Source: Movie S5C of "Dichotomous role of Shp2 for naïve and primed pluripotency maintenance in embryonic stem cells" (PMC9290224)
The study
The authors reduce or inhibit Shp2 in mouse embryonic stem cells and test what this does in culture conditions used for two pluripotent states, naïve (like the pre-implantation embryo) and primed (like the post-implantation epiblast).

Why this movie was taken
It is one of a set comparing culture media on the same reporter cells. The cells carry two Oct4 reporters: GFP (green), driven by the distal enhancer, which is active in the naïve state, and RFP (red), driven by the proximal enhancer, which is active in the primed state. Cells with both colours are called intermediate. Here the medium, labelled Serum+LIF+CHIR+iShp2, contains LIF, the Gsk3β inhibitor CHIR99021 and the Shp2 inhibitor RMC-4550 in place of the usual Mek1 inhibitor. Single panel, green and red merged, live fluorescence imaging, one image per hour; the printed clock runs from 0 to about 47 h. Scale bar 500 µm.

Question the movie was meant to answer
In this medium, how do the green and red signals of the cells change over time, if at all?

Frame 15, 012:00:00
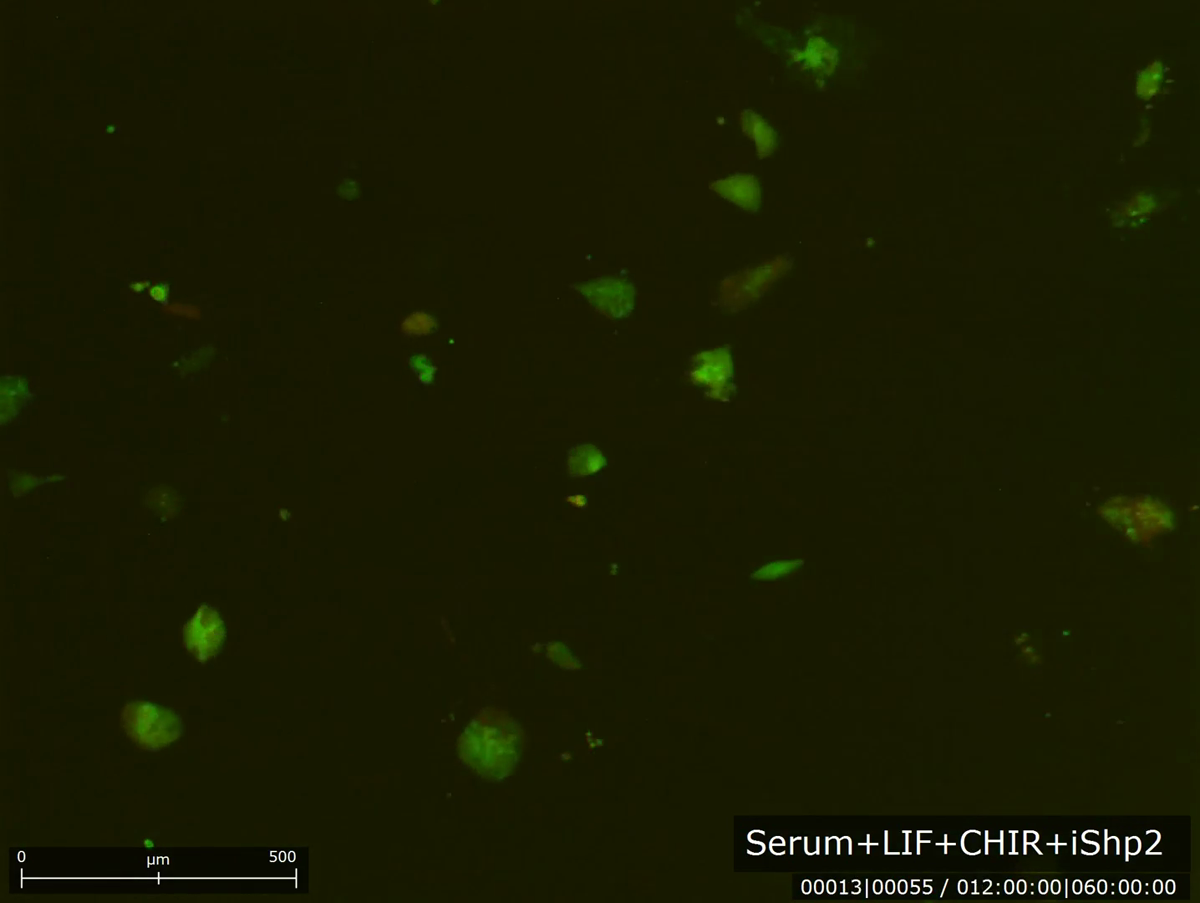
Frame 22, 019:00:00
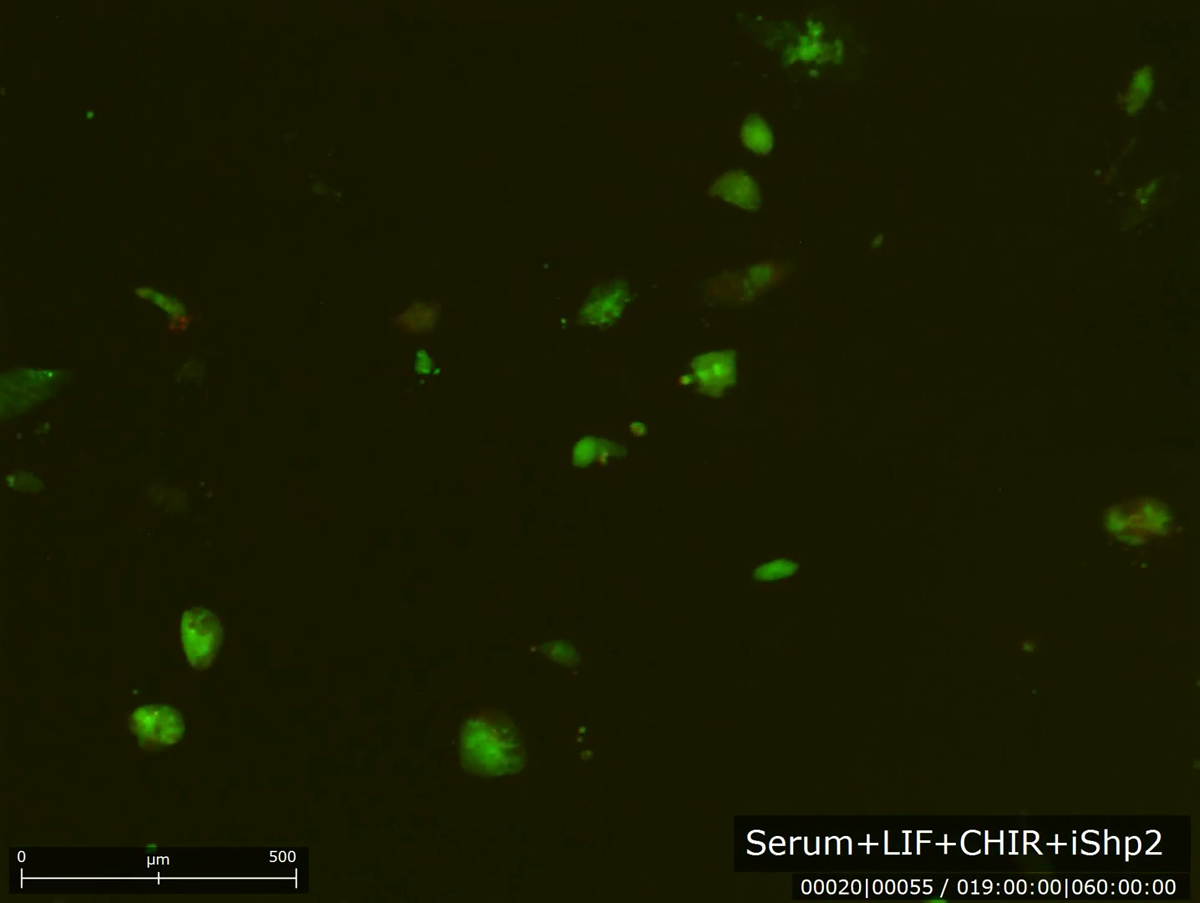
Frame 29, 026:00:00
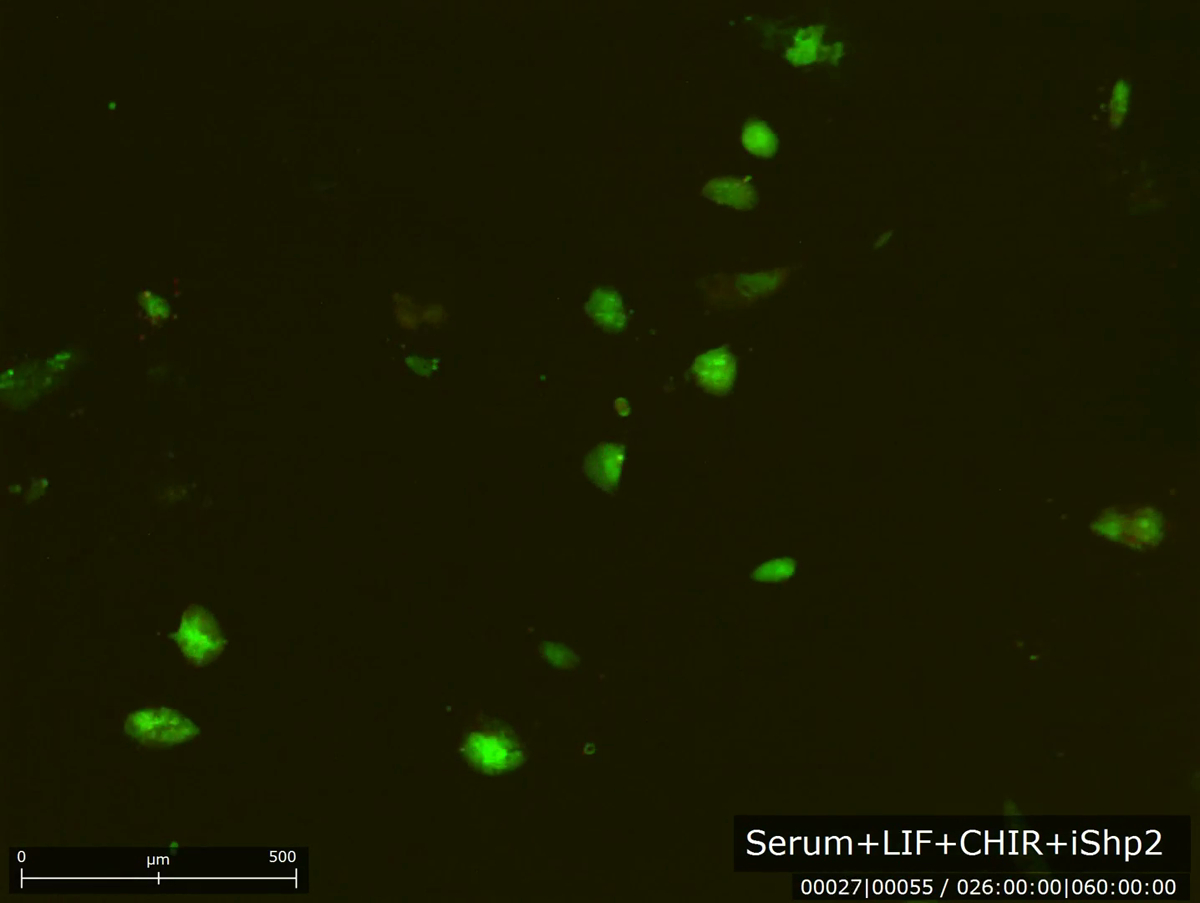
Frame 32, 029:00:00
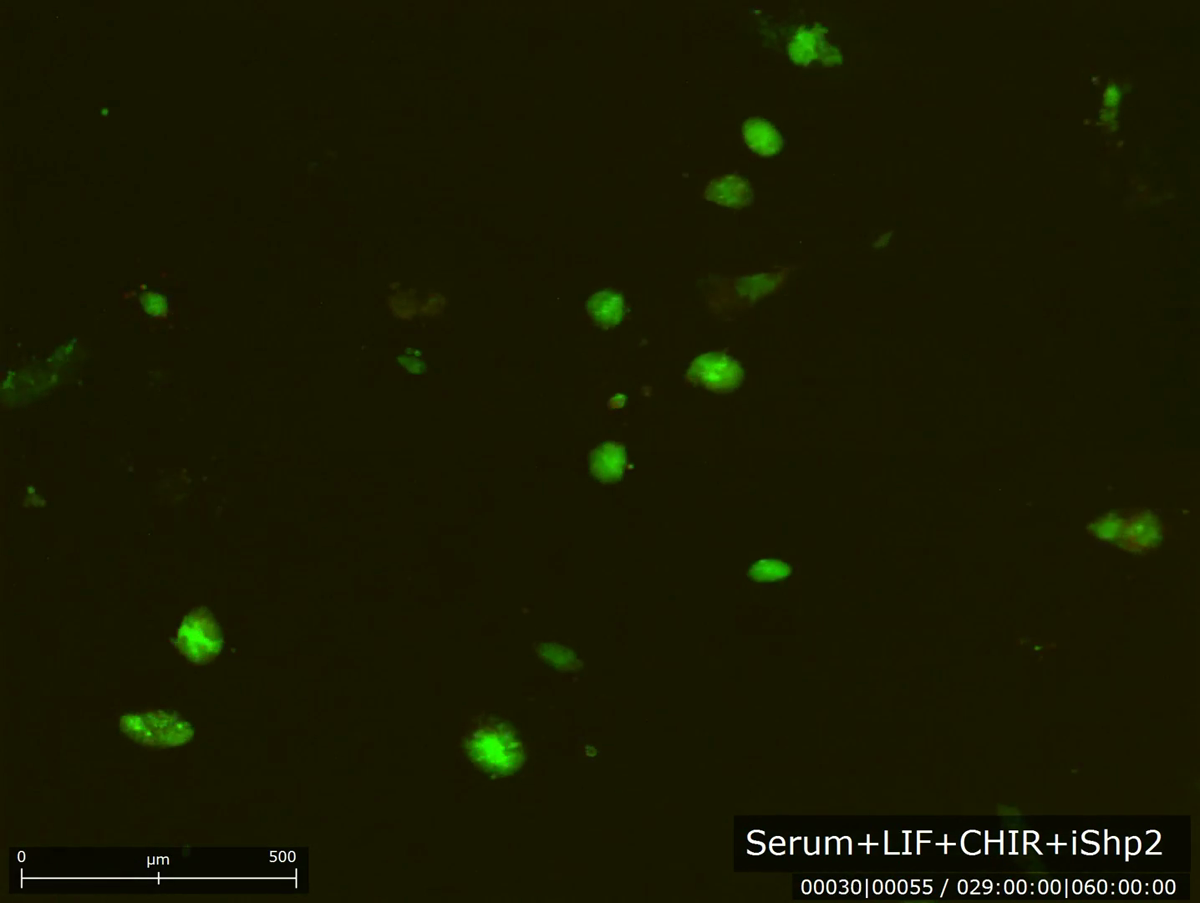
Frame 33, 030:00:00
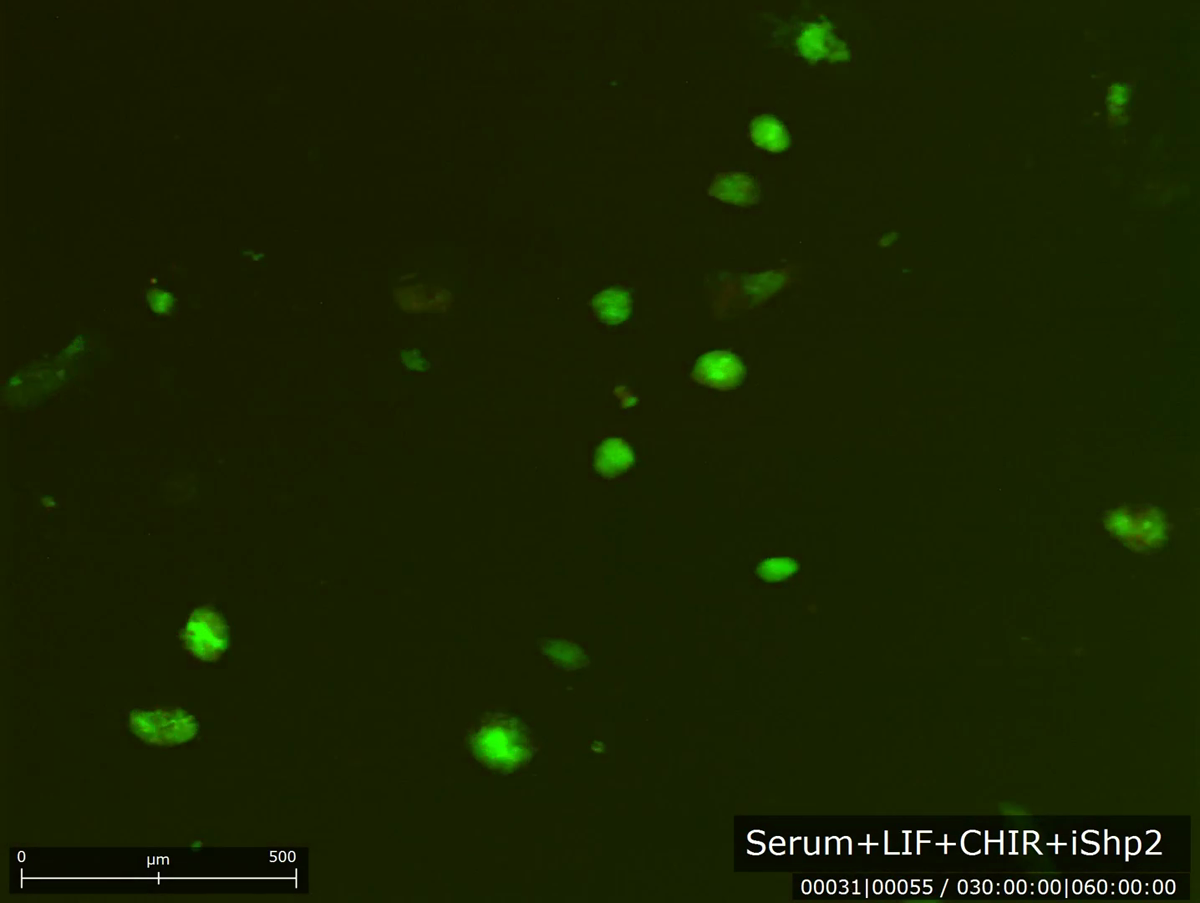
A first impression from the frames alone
Neighbouring colonies diverge: compact ones become GFP-bright, flat ones plateau or dim, and one pair reverses its starting rank. In the upper pair, the upper colony starts thin, dim and RFP-tinged while the one below is the brighter GFP colony. The upper one condenses to an oval by about 16-19 h and goes on to the display limit. The lower one flattens and is clearly dimmer from about 33 h on. The lower-left pair separates in the same way after about 21-26 h: one rounds and saturates, the other elongates and dims. So starting reporter level did not predict outcome in the upper pair, and shape changed before the largest brightness difference. Colonies about 100 µm apart share medium, inhibitor and light, so a purely medium-level cause is unlikely. Inference: compaction, adhesion or tension may gate how fully cells use the distal enhancer when Shp2 is inhibited, perhaps because Shp2 also acts downstream of integrins. Thickness alone makes compact colonies look brighter, but it should not make the flat neighbours lose summed signal.

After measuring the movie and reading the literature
Neighbouring stem-cell colonies drift apart in green signal
In the same dish, stem-cell colonies 110-190 micrometres apart follow different courses, one becoming bright green and rounded while its neighbour stalls or fades and spreads, but neither shape nor green signal consistently changes first, and diverging colonies are also seen without the Shp2 inhibitor.

What cannot be settled comes first: cause, cell number and expression per cell are untested, because there is no adhesion perturbation and no nuclear marker, and the key control (LIF+2i) offers no clean pair of close neighbours.

What is seen is sound. In 2 of 2 named pairs, colonies in the Shp2-inhibitor medium part ways. In the upper pair the colony with about half its neighbour's green signal overtakes it at 17-18 h and ends more than twice as bright (205k vs 94k). In the lower-left pair the two are almost superimposable for 20 h, then one climbs to 343k while the other peaks near 188k and ends at 145k. Fixed apertures agree, and clipping hides part of the difference, so thickness or display is not the cause. In 4 of 4 close pairs, partly sharing colonies, the one that gained more is rounder at the end. Across all 14 clean colonies, however, final roundness and total gain are unrelated (rho 0.17).

The proposed mechanism needs shape to change first. Among 5 slow colonies, green stalled first in 3 and flattening came first in 2. The clearest case is the upper pair: the loser stalled at 13-15 h and flattened at about 37 h, and the winner was ahead in rate while still irregular. The lower-left colony is ambiguous, with elongation and slowdown within a few hours of each other. Shape at 15 h does not predict later gain (rho -0.10). A modest effect of shape is not excluded.

Divergence is not special to Shp2 inhibition: the spread is the same in LIF+2i (SD 1.06 vs 1.07). Against my reading, LIF+2i colonies gain more (median log2 2.75 vs 1.43, p 0.012) and fewer are slow (2 of 14 vs 5 of 14), so a weaker medium effect may be present. Each colony keeps its own course: earlier gain predicts later gain in 4 of 4 movies tested (rho 0.63-0.73). I withdraw a link between stalling and red loss, since bleed-through correction abolishes it. My inference is plain colony heterogeneity, with spreading as a companion of stalling.

The paper plots condition averages for this movie (Fig. 5K) and dome retention (Fig. 5G); Fig. S4 was unavailable. Round, Oct4-GFP-bright and flattened, dimmer colonies side by side on feeders were published in 2010 (PMC3001487), and spreading as a driver of exit is in PMC3898852 and PMC7875115. Only the hourly course of a few colonies under this inhibitor is left, and it is ordinary.

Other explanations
1. Shape/adhesion gates distal-enhancer use under Shp2 inhibition (first reader). For: 4 of 4 close pairs have the rounder colony gaining more; flattening first in 2 of 5 slow colonies; circularity at 30 h vs later gain leans positive (rho 0.44, p 0.11). Against: GFP stall first in 3 of 5 (one of these ends round, circularity 0.93); circularity at 15 h does not predict later gain (rho -0.10, p 0.74). The needed perturbation (adhesion, ROCK or FAK) was not done and cannot be done here. About 10%; not excluded.
2. Proliferation or cell-loss differences with constant GFP per cell. For: summed GFP is cells times expression. Against: final areas are similar while mean green differs over twofold (125 vs 58; 148 vs 57), but thickness is unknown. About 15% as sole cause; cannot be tested without a nuclear marker.
3. Optical or display artefact. Aperture sums agree, neighbours share light, clipping works against the effect. About 2%.
4. Feeder or substrate patchiness. The line is maintained on feeders; their presence in this movie is not stated. Untestable here; about 3% as sole cause.

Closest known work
Nearest: PMC3001487 (opened): Oct3/4::GFP mouse ES colonies on rigid dishes or feeders in LIF range from round to flattened with corresponding GFP differences; soft gels make all round and bright. Same: neighbouring colonies, shape matched to Oct4-GFP. Differs: still images, no Shp2 inhibitor, no per-colony course. Left as new: only the hourly course of a few colonies under iShp2.
PMC3898852 (opened): restricting spreading keeps Oct4/Nanog without LIF; says shape change precedes Oct4 loss. The proposed causal idea, without Shp2.
PMC7875115 (opened): asynchronous round/spread cells at 24 h, round = Nanog high; membrane tension gates ERK. 2i withdrawal.
PMC8372029 (opened): C3G loss gives spherical raised colonies, weak adhesion, more self-renewal. Different gene.
PMC2655646 (abstract only): Shp2 loss or inhibition blocks mouse ES differentiation.
PMC5216394, PMC3398752 (abstracts only): flattened cells without 2i; serum cultures more heterogeneous.

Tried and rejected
Withdrawn: stalled colonies selectively lose RFP. The raw link (rho 0.82) vanishes when 8% or 12% green bleed-through is removed (rho -0.27, -0.36, not significant) and turns negative in LIF+2i (-0.63, p 0.017). The 8% and 12% are assumed values; saturated colonies show about 14 red units.
Narrowed: 'same as LIF+2i' now means spread only; the medians differ (p 0.012).
Non-predictors here: starting GFP (rho -0.11), R/G (-0.05), circularity (0.08); early gain vs circularity at 30 h is only suggestive (0.46, p 0.098). Many correlations, uncorrected. Growth predicting growth shows that the tracking can find a relation. First tracking script gave no output and was rewritten.

